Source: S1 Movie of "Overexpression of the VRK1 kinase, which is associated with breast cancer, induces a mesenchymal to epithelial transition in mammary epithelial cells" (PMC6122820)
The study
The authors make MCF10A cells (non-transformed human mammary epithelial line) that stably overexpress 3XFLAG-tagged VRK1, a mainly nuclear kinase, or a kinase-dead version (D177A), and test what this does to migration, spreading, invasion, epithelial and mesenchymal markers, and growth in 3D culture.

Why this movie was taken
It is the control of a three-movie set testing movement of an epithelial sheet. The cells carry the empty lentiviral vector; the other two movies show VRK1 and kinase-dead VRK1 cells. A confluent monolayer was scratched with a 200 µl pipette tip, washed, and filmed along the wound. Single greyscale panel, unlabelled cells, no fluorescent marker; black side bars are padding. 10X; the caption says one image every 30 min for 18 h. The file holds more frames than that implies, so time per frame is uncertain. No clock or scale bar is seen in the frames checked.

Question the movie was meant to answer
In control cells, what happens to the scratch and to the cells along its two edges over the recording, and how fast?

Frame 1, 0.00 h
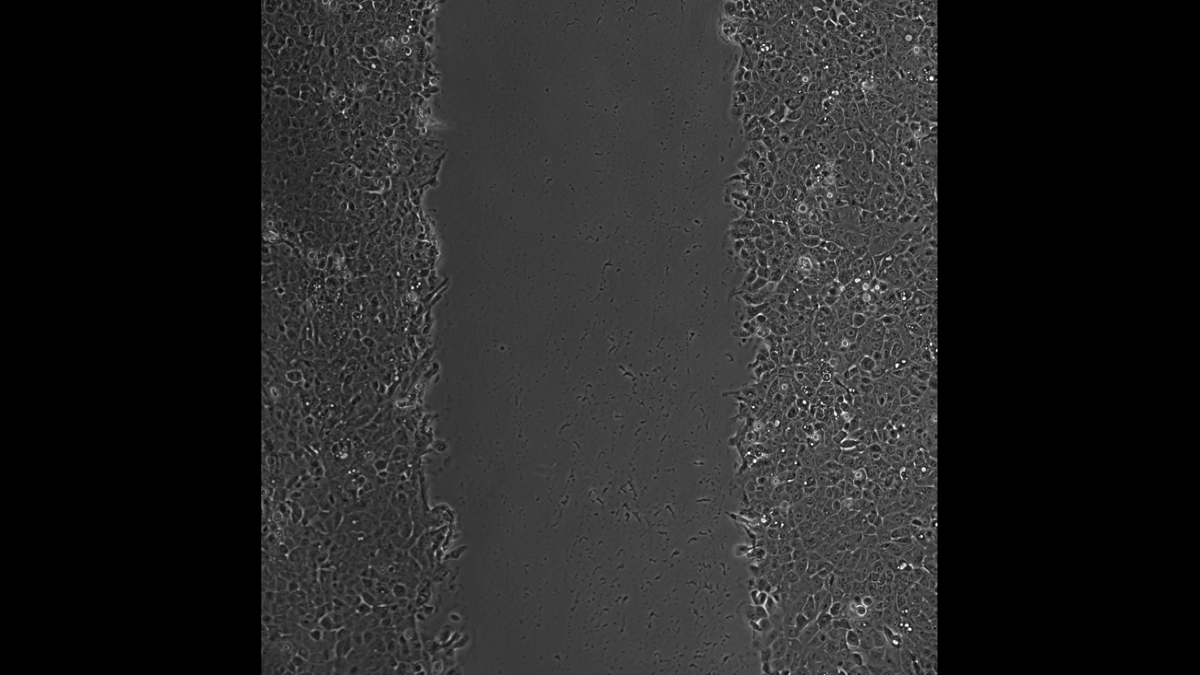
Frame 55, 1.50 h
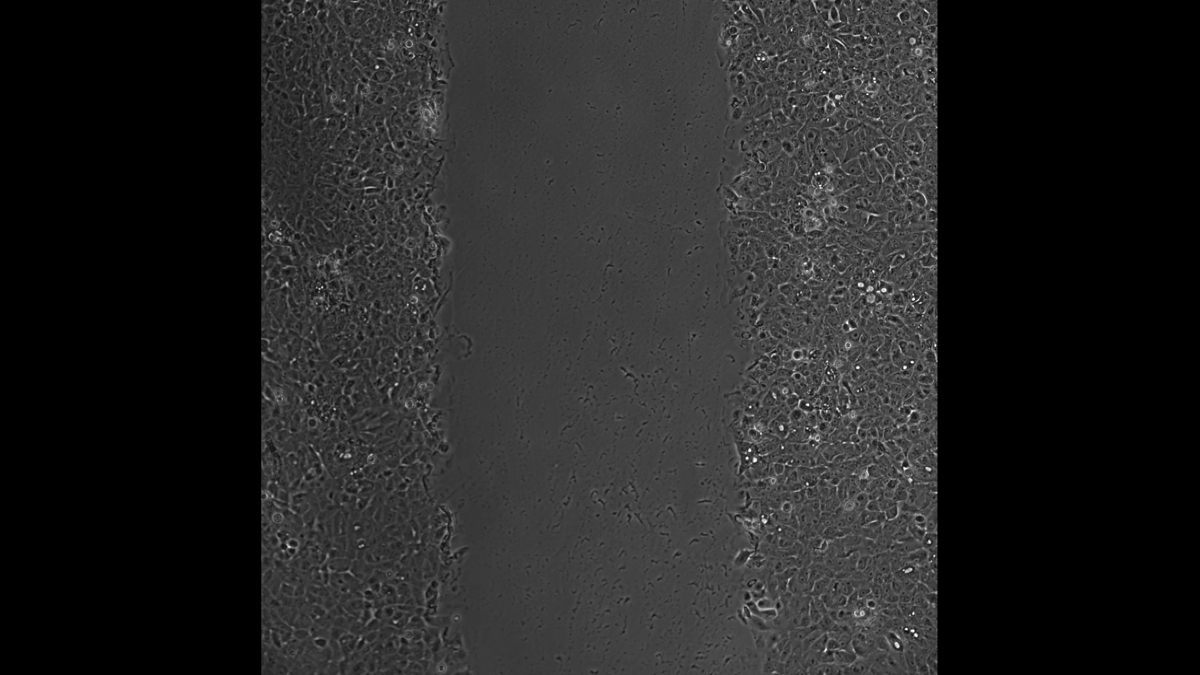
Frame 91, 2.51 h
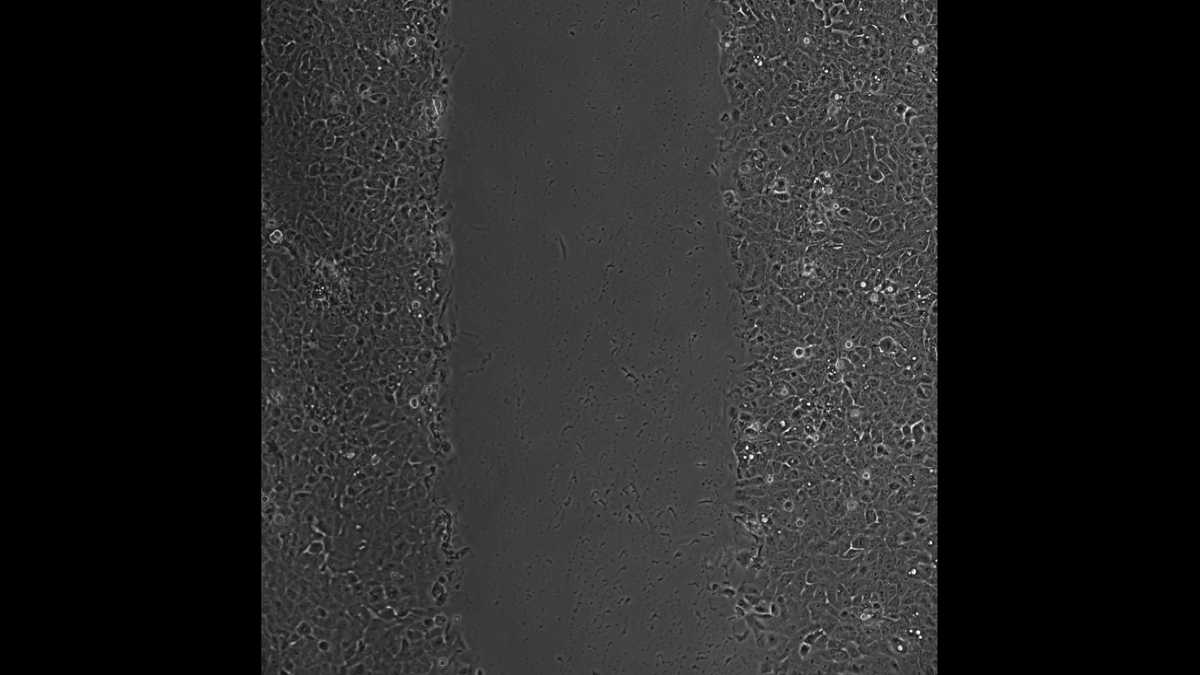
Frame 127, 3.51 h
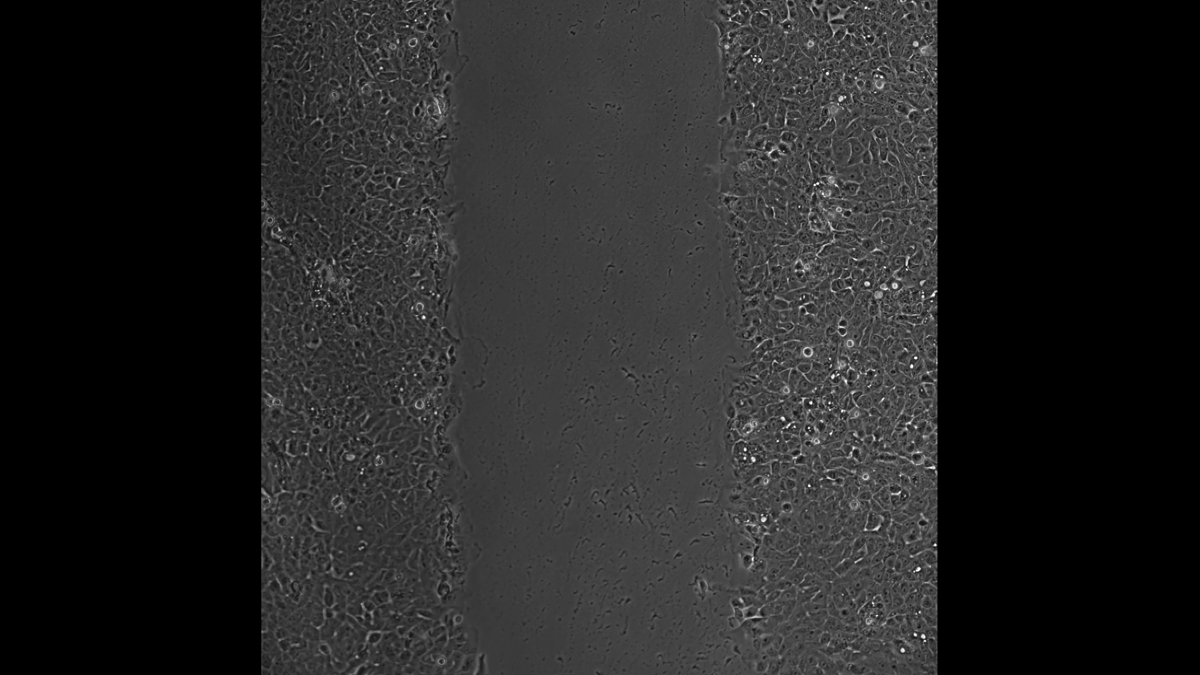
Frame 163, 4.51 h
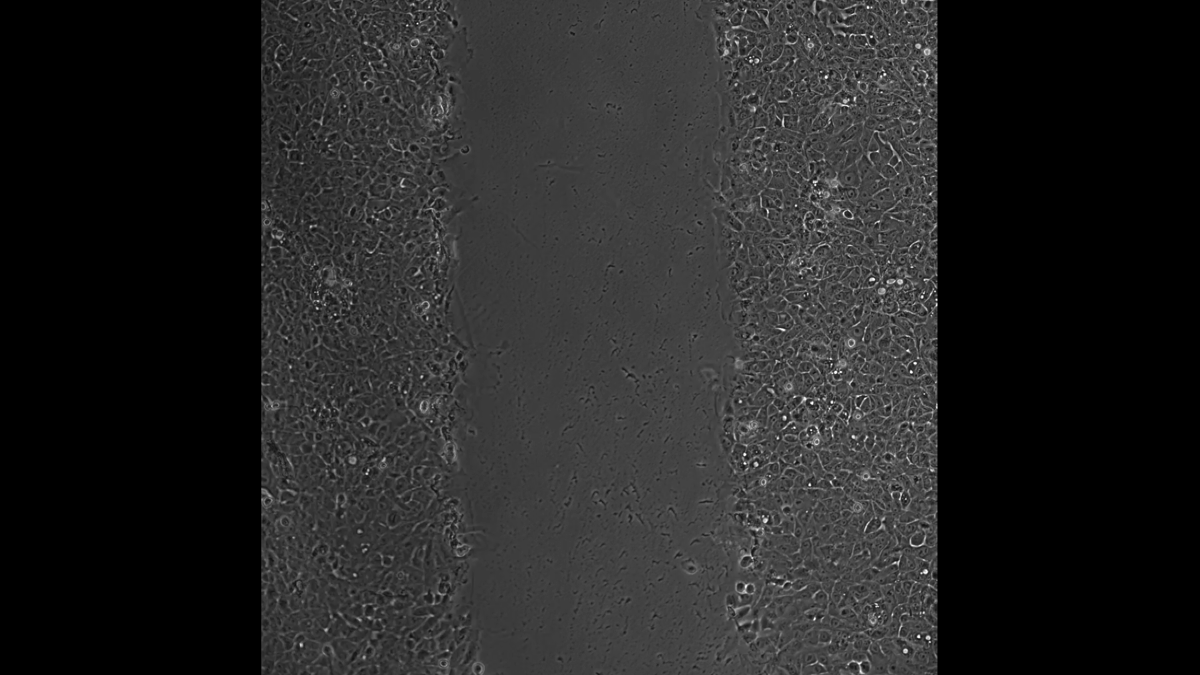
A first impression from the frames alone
The band behind each front widens by about two-thirds to twofold, so it expands more than it translates. Seen: the deep left clump and the right ring body each end only about a fifth to a third as far toward the wound as their fronts. By eye the clump-to-front distance roughly doubles on the left, and the ring-to-front distance grows by somewhat under twofold on the right. Packing in the band still looks close to cobblestone and no holes open. Inference: cell spreading, division in the band, or cells sliding in from along the wound must supply the extra area. The notes describe graded drift but do not draw out this area budget, which bears directly on migration versus proliferation. The landmarks may ride loosely on the sheet.

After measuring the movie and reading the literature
Sheet stretches behind both closing wound edges
In the two separate wounds available, tissue 25-140 pixels behind each edge stretches towards the gap and gains roughly 20-90% in area, as migrating epithelial sheets are known to do; whether bigger cells or more cells fill it is not settled, and the kinase-dead movie turns out to show the same wound as this control.

The question of what fills the new area cannot be settled here: it needs labelled nuclei and a division block, and the one texture-based size test I could run came out against simple cell enlargement. What can be measured is how the sheet moves.

When a scratch closes, a bank can slide forward as a block or stretch. In this movie it does both, depending on depth. The file repeats 36 images; plate drift is about 4 px. Over 15 h the left and right fronts advanced 127.5 and 93.5 px. Tissue starting 40 px behind moved about 70% as far, tissue at 100 px 34% and 27%, and tissue at 140 px 26% and 12%. The first rows mostly translate; wider bands gain more width than they translate, widening 1.6-2.0-fold.

Landmarks agree on the left: the deep clump moved about 25% as far as its front and its band widened 1.9-fold. The right ring body I tracked moved about 63% as far, with a 1.5-fold band, so the reader's 'fifth to a third' fails there.

Area rose in 8 of 8 bank-by-depth bins. Patches lengthened 1.3-1.8-fold towards the wound and kept their length along it (1.00-1.12), arguing against sliding in along the wound. S2, the only other independent wound, also gained area in 8 of 8 bins, with less and later strain and some shortening along the wound (0.87-0.98).

Evidence on the source of area conflicts. One co-moving patch viewed throughout showed 1 clear division while its area reached 1.41, mostly late, and few candidate rings looked mitotic. Yet autocorrelation width fell in 6 of 6 S1 bands and 5 of 6 S2 bands, where enlarging an image made it rise, and crude segment counts rose with area. Sharper late borders may explain this, but I did not show that. Spreading over division is near even, about 50% to 40%.

A separate result limits these files. S1 (vector) and S3 (kinase-dead) show overlapping fields of one wound at the same times: correlation 0.921-0.955 at one fixed shift in 12 of 12 time points, against 0.02-0.03 between S1 and S2. The Fig 2A panels look shifted copies too. Which label is right is unknown, so the cell identity of this control is uncertain.

The paper reports closure, not strain, in what I read. Edge-to-bulk velocity gradients persisting without division are established in MDCK sheets (PMC5990758). The stretch is real and ordinary.

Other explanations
1. Division supplies most of the area: about 40%. For: texture scale flat or falling while area grows, segment counts rising, and no antimitotic in the Methods passages read. Against: 1 clear division in the one fully viewed patch, few mitotic figures among thumbnails; detector sensitivity was never measured.
2. Cells slide in from along the wound as the main source: about 5%. Against: along-wound stretch 1.00-1.12 in S1. In its favour: 0.87-0.98 in S2, so a minor contribution there.
3. Landmarks slip over the sheet: about 5%. Against: flow and template tracks agree within about 6 px for deep landmarks.
4. Drift, repeated frames or display artefact: about 1%. Drift is about 4 px against 90-130 px of motion, and the banks move in opposite directions.

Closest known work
Nearest: PMC5990758 (opened), MDCK strips expanding into free space. Same: velocity gradient along the migration axis, larger cell radius/lower density linked to faster motion, persisting with mitomycin C. Differs: MDCK, barrier release, nuclei tracked. PMC3053312 (opened): crawling model of MDCK wounds stating that the first 10-12 h do not depend on division; differs in being a model and in line. PMC13494834 (opened): released MDCK colonies converge on one size and density; differs in geometry and line. PMC6110746 (abstract only): followers pull on leaders at the margin. What is left as new: only depth-resolved strain numbers for two MCF10A scratch wounds, a new instance rather than a new effect.

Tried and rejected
Segment counts at sigma 1.5 with a low threshold tracked filter scale (about 100-120 px2 everywhere), so they are weak evidence; that run also stopped with an error after 5 bands. The re-tuned version passed a zoom control only in part. Checks returned no output. Manual cell counts from magnified windows were too uncertain to report. Automatic mitosis detection gave mostly non-mitotic rings. S3 as a repeat was rejected.

